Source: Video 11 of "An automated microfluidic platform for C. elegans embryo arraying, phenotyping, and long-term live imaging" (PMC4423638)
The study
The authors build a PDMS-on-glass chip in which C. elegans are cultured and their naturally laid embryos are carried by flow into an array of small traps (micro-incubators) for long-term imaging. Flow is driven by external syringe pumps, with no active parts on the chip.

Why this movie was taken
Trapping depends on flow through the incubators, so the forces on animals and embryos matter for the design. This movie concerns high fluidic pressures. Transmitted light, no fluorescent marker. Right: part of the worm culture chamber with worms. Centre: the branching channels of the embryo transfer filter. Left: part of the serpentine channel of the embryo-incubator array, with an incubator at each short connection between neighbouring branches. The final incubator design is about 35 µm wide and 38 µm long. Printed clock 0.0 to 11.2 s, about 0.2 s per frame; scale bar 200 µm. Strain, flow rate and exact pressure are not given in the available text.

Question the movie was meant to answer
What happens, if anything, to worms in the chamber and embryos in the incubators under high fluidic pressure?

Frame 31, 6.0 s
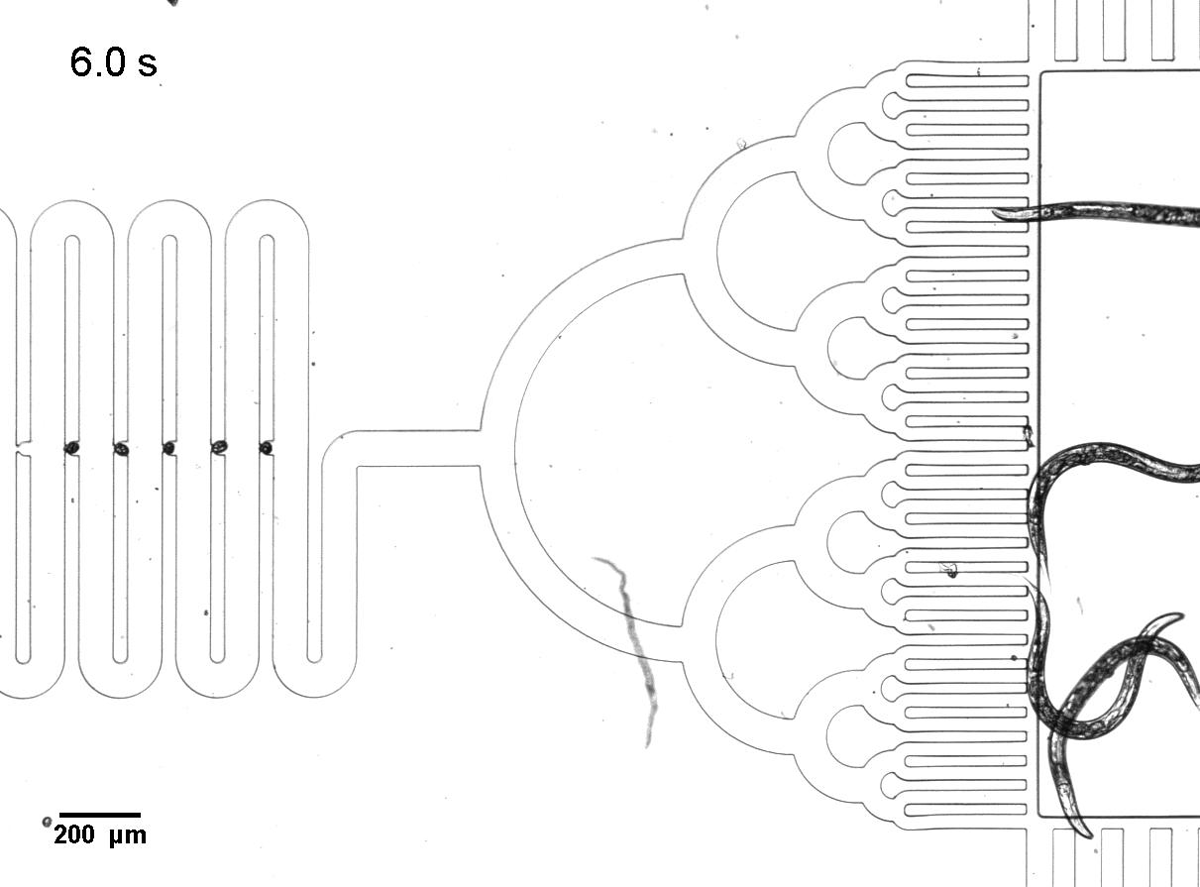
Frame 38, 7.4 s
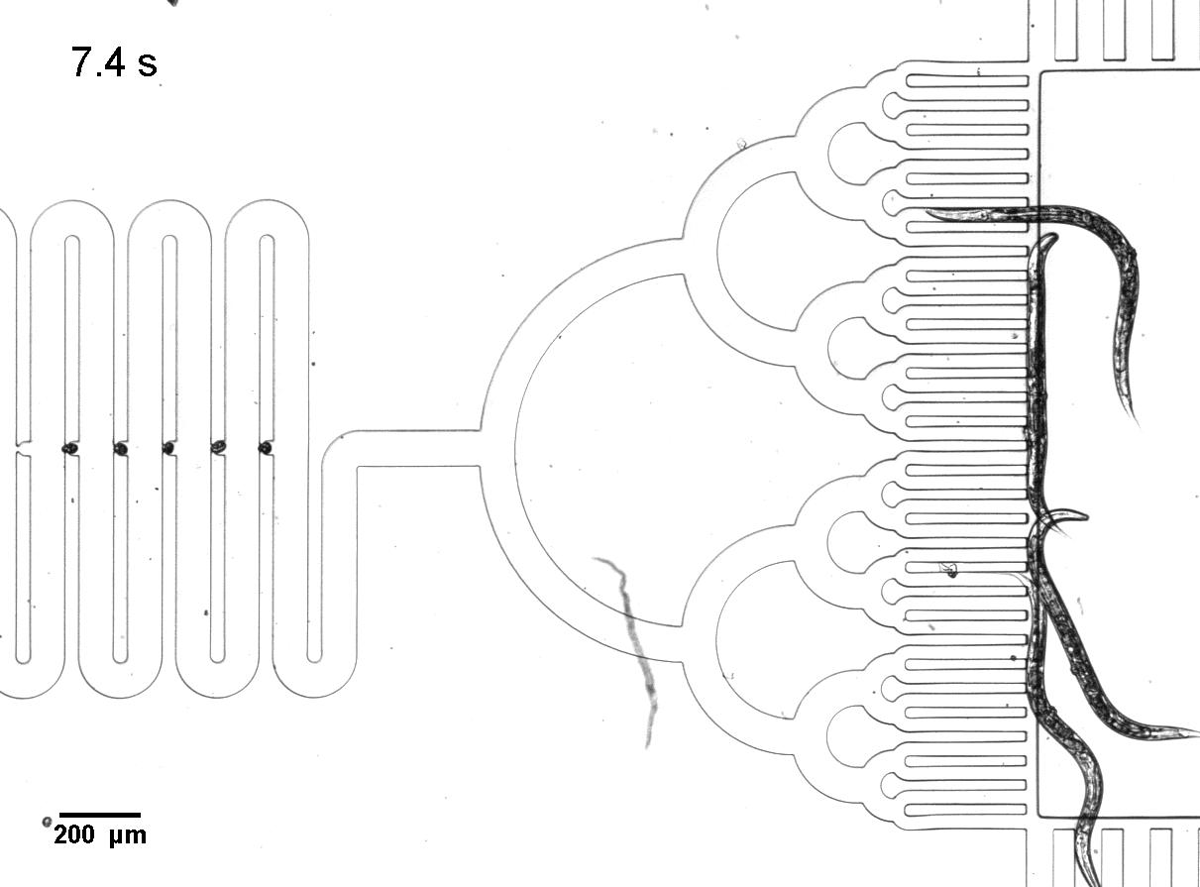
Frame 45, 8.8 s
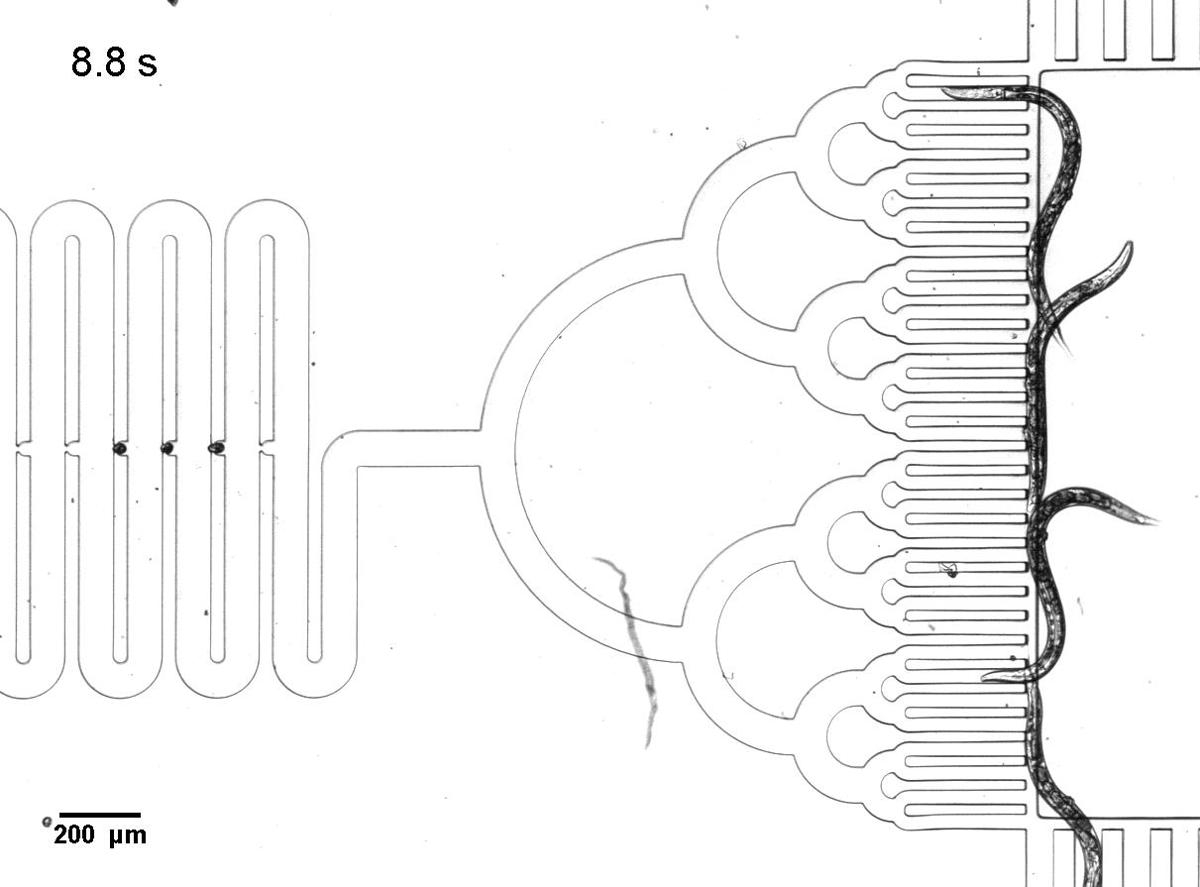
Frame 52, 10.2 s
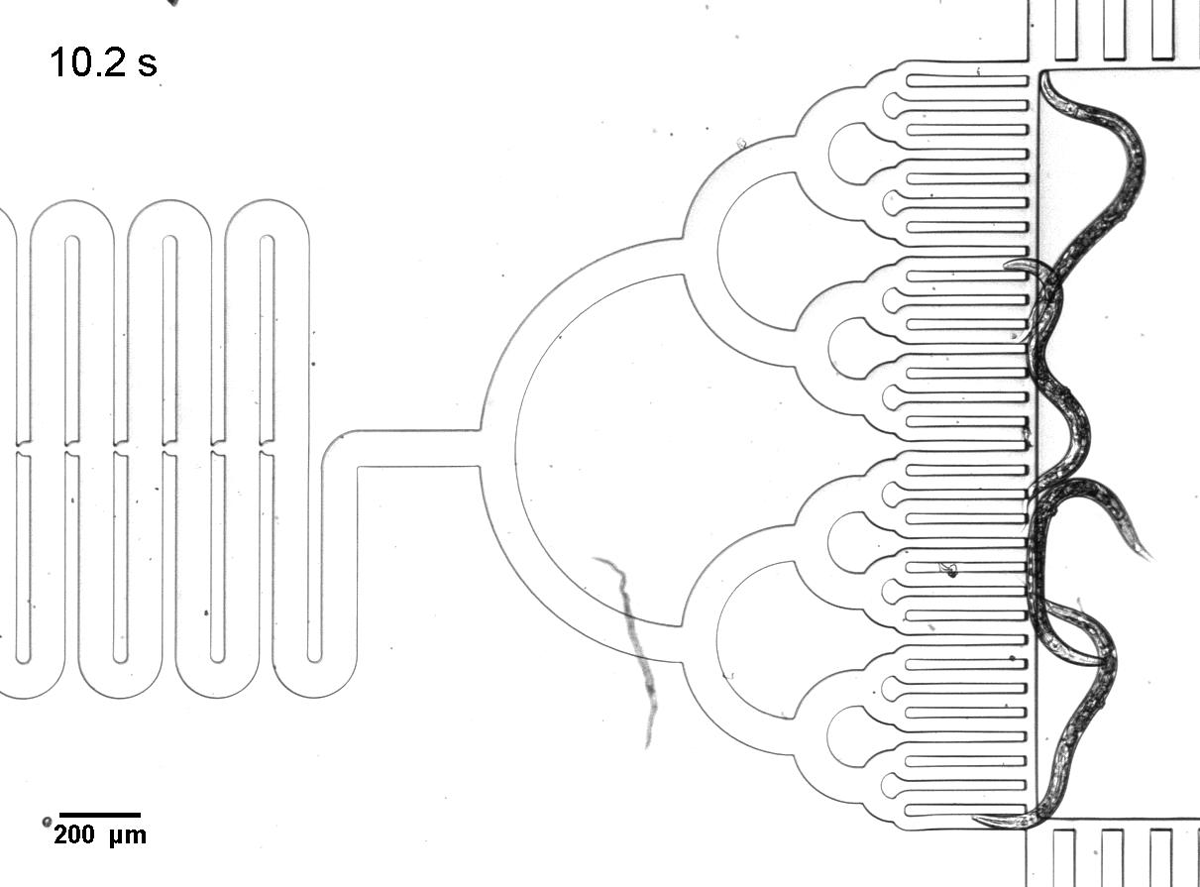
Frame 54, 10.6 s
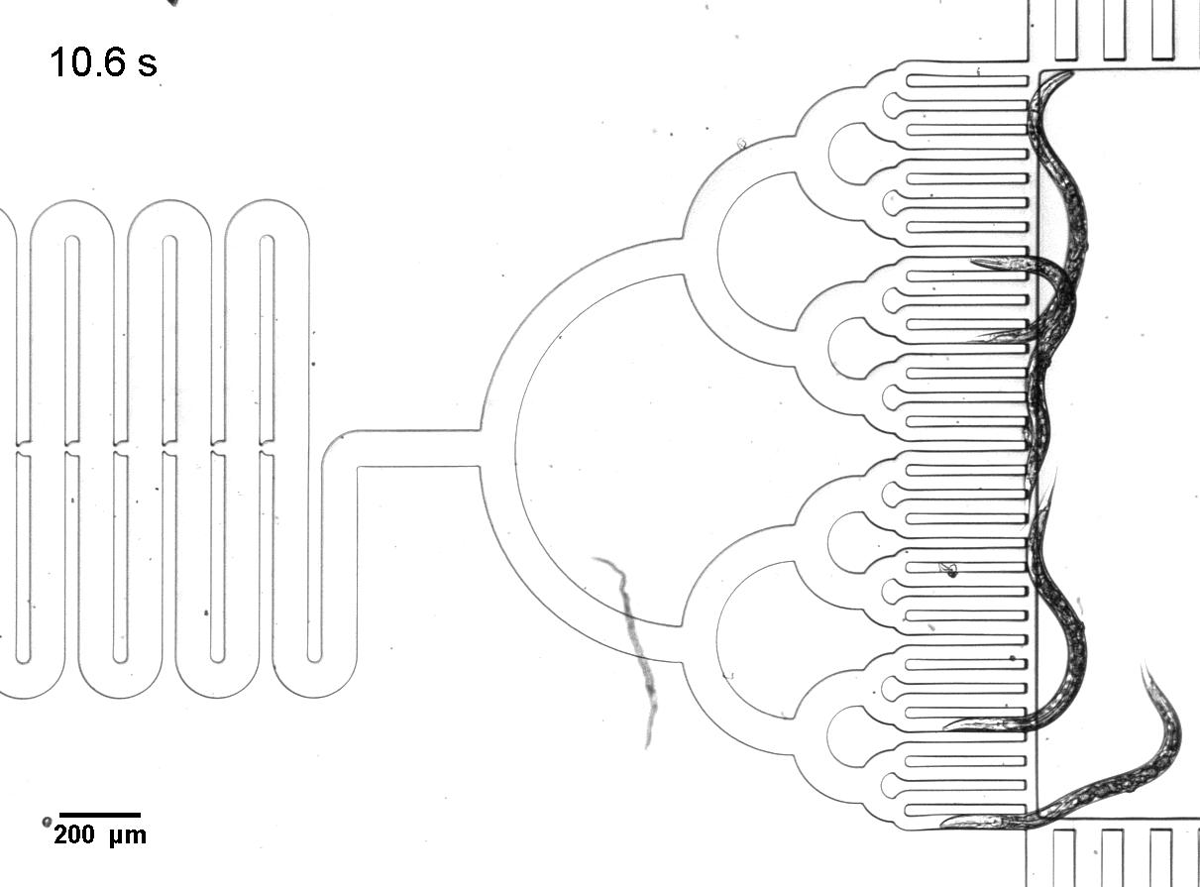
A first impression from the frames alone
Embryos yield out of order (5, 1, 2 and 3 together, then 4), spread over about 2 s. Seen: the fifth embryo is gone between 7.4 and 7.6 s, the first between 8.4 and 8.6 s, the second and third in one interval at 8.8-9.0 s, and the fourth at 9.4-9.6 s. All five began creeping together at about 4.4 s. A simple pressure gradient along the serpentine should give an ordered sequence, so differences in egg stiffness, stage, orientation, size or trap shape are likely (inference). If so, the array could work as a single-egg yield-pressure assay.

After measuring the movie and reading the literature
Worm eggs pop through traps out of order
When flow through the chip is pushed too hard, worm eggs squeeze out of their traps in an order that does not follow the line of traps; the movie cannot tell whether the eggs, the traps or how each egg sits decides the order.

Five C. elegans eggs sit in series along a serpentine channel, each against a narrow drain. No test here measures an egg's stiffness, its stage or the pressure on it, so the cause of the release order remains untested.

The observation itself stands. All five eggs begin to sink into their drains at 4.2-4.6 s. They let go at different moments: the fifth between 7.4 and 7.6 s, the first between 8.4 and 8.6 s, the second and third between 8.8 and 9.0 s, the fourth between 9.4 and 9.6 s. No frames repeat and empty traps stay still.

The reader's premise is weaker. The supplement treats each trap and its bypass loop as sharing one pressure drop. If loops and flow are equal along the chain, the trap drops are equal, and falling absolute pressure need not order the eggs (inference). Channel walls darken upstream first, which may reflect PDMS swelling, yet the most downstream egg left first.

Video 12, a flush of 20 eggs, repeats the out-of-order release: 1 of 1 testable movie. Upstream eggs tended to go earlier, but 57 of 190 pairs were reversed. Freed eggs were recaptured or piled onto occupied traps, so these are not 20 independent tests.

One unplanned comparison suggested that alternate traps differ. By frame 32, 8 of 10 even traps and 0 of 10 odd traps had released; one frame later it was 8 and 3. The bias survives correction for eight predictors (p=0.018) but not removal of the piled-on traps and the earliest one (p=0.13). In the main movie the same tendency has p=0.2. Eggs on the two sides tilt oppositely, but tilt does not predict release, and loop lengths are nearly equal. I keep this as a lead only. Egg area is a similarly weak predictor and loses significance once position and trap side are included.

The reading that egg or trap differences set the order is therefore partly supported: something other than position matters, but egg and trap are not separated. The reader's refuting pattern, the same traps yielding in the same order, was not shown either (rho 0.46, p=0.44).

The paper already says that high pressure squeezes eggs through the drain, citing this movie, and that a pulse empties the array. Order and spread are not reported, and the figures opened do not show them. Shell mechanics have been measured by indentation (PMC7196560). What is new is small: scattered, out-of-order release. A yield assay is conceivable, but would first need metered pressure and swapped eggs.

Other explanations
(1) Egg mechanics, stage or size alone (about 18%). For: eggs look different (T2 is clearer); Video 12 area rho -0.47, p=0.036. Against: area is not significant jointly with position and trap side (p=0.21) or within either side; main-movie areas (T1 186, T2 247, T3 192, T4 224, T5 227 px) do not follow order.
(2) Trap fabrication alone (about 7%). Drain is about 5 px wide, so micrometre differences are invisible. Against: empty mouths agree within 0.4 px. T1-T5 against Video 12 traps 20-16: rho 0.46, p=0.44, no demonstrated recurrence, and chip identity is unknown.
(3) PDMS swelling or pressure wave (contributes). For: upstream-first darkening, weak upstream bias in Video 12, slight drain widening. Against: T5, the most downstream loaded trap, left first.
(4) Coupling between eggs. For: in Video 12 emptied traps refill and freed eggs pile on occupied traps 15 and 11; T2 and T3 leave together soon after T1. Against: T5 left first with nothing seen freed upstream. Not excluded for T2/T3.
(5) Unequal bypass loops as cause of a trap-side bias: not supported in Video 12, loop ends about 209 px above and 211 px below the trap.
(6) Imaging artefact or repeated frames: excluded.

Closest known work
Nearest: PMC4423638 (opened), the same movie; reports squeezing and flushing. Left as new: release out of trap order, with a roughly 2 s spread.
PMC7196560 (opened in passages): indentation of single C. elegans eggs; shell modulus about 0.12 GPa, greatly reduced by bleach and chitinase. Same: egg mechanics. Differs: a calibrated indenter, not flow through a drain.
PMC5980161 (opened in passages): serpentine microtraps for C. elegans embryos; no release order in passages read.
PMC8433184 (searched within): embryo incubators; no squeeze-out found. PMC9943735 (searched within): no match for the terms.
Abstract only: PMC10045894 and PMC6413237 (aspiration chips), PMC5605504 (capsules through constrictions), PMC10538085 (trap modelling): the general assay idea is known.

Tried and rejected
Wrong crop row missed the eggs; redone. Leading edge did not forecast order until late. Absolute tilt looked predictive (rho 0.67) because of debris in masks; with cleaner masks rho 0.29, p=0.21. Trap-side permutation p=0.002 became 0.010 with position refitted in each shuffle, and was not robust to dropping traps. Unequal loops rejected. The search for eggs in transit had no positive control, so its null does not count. Loop ends in the main movie were not measured for alternate columns.

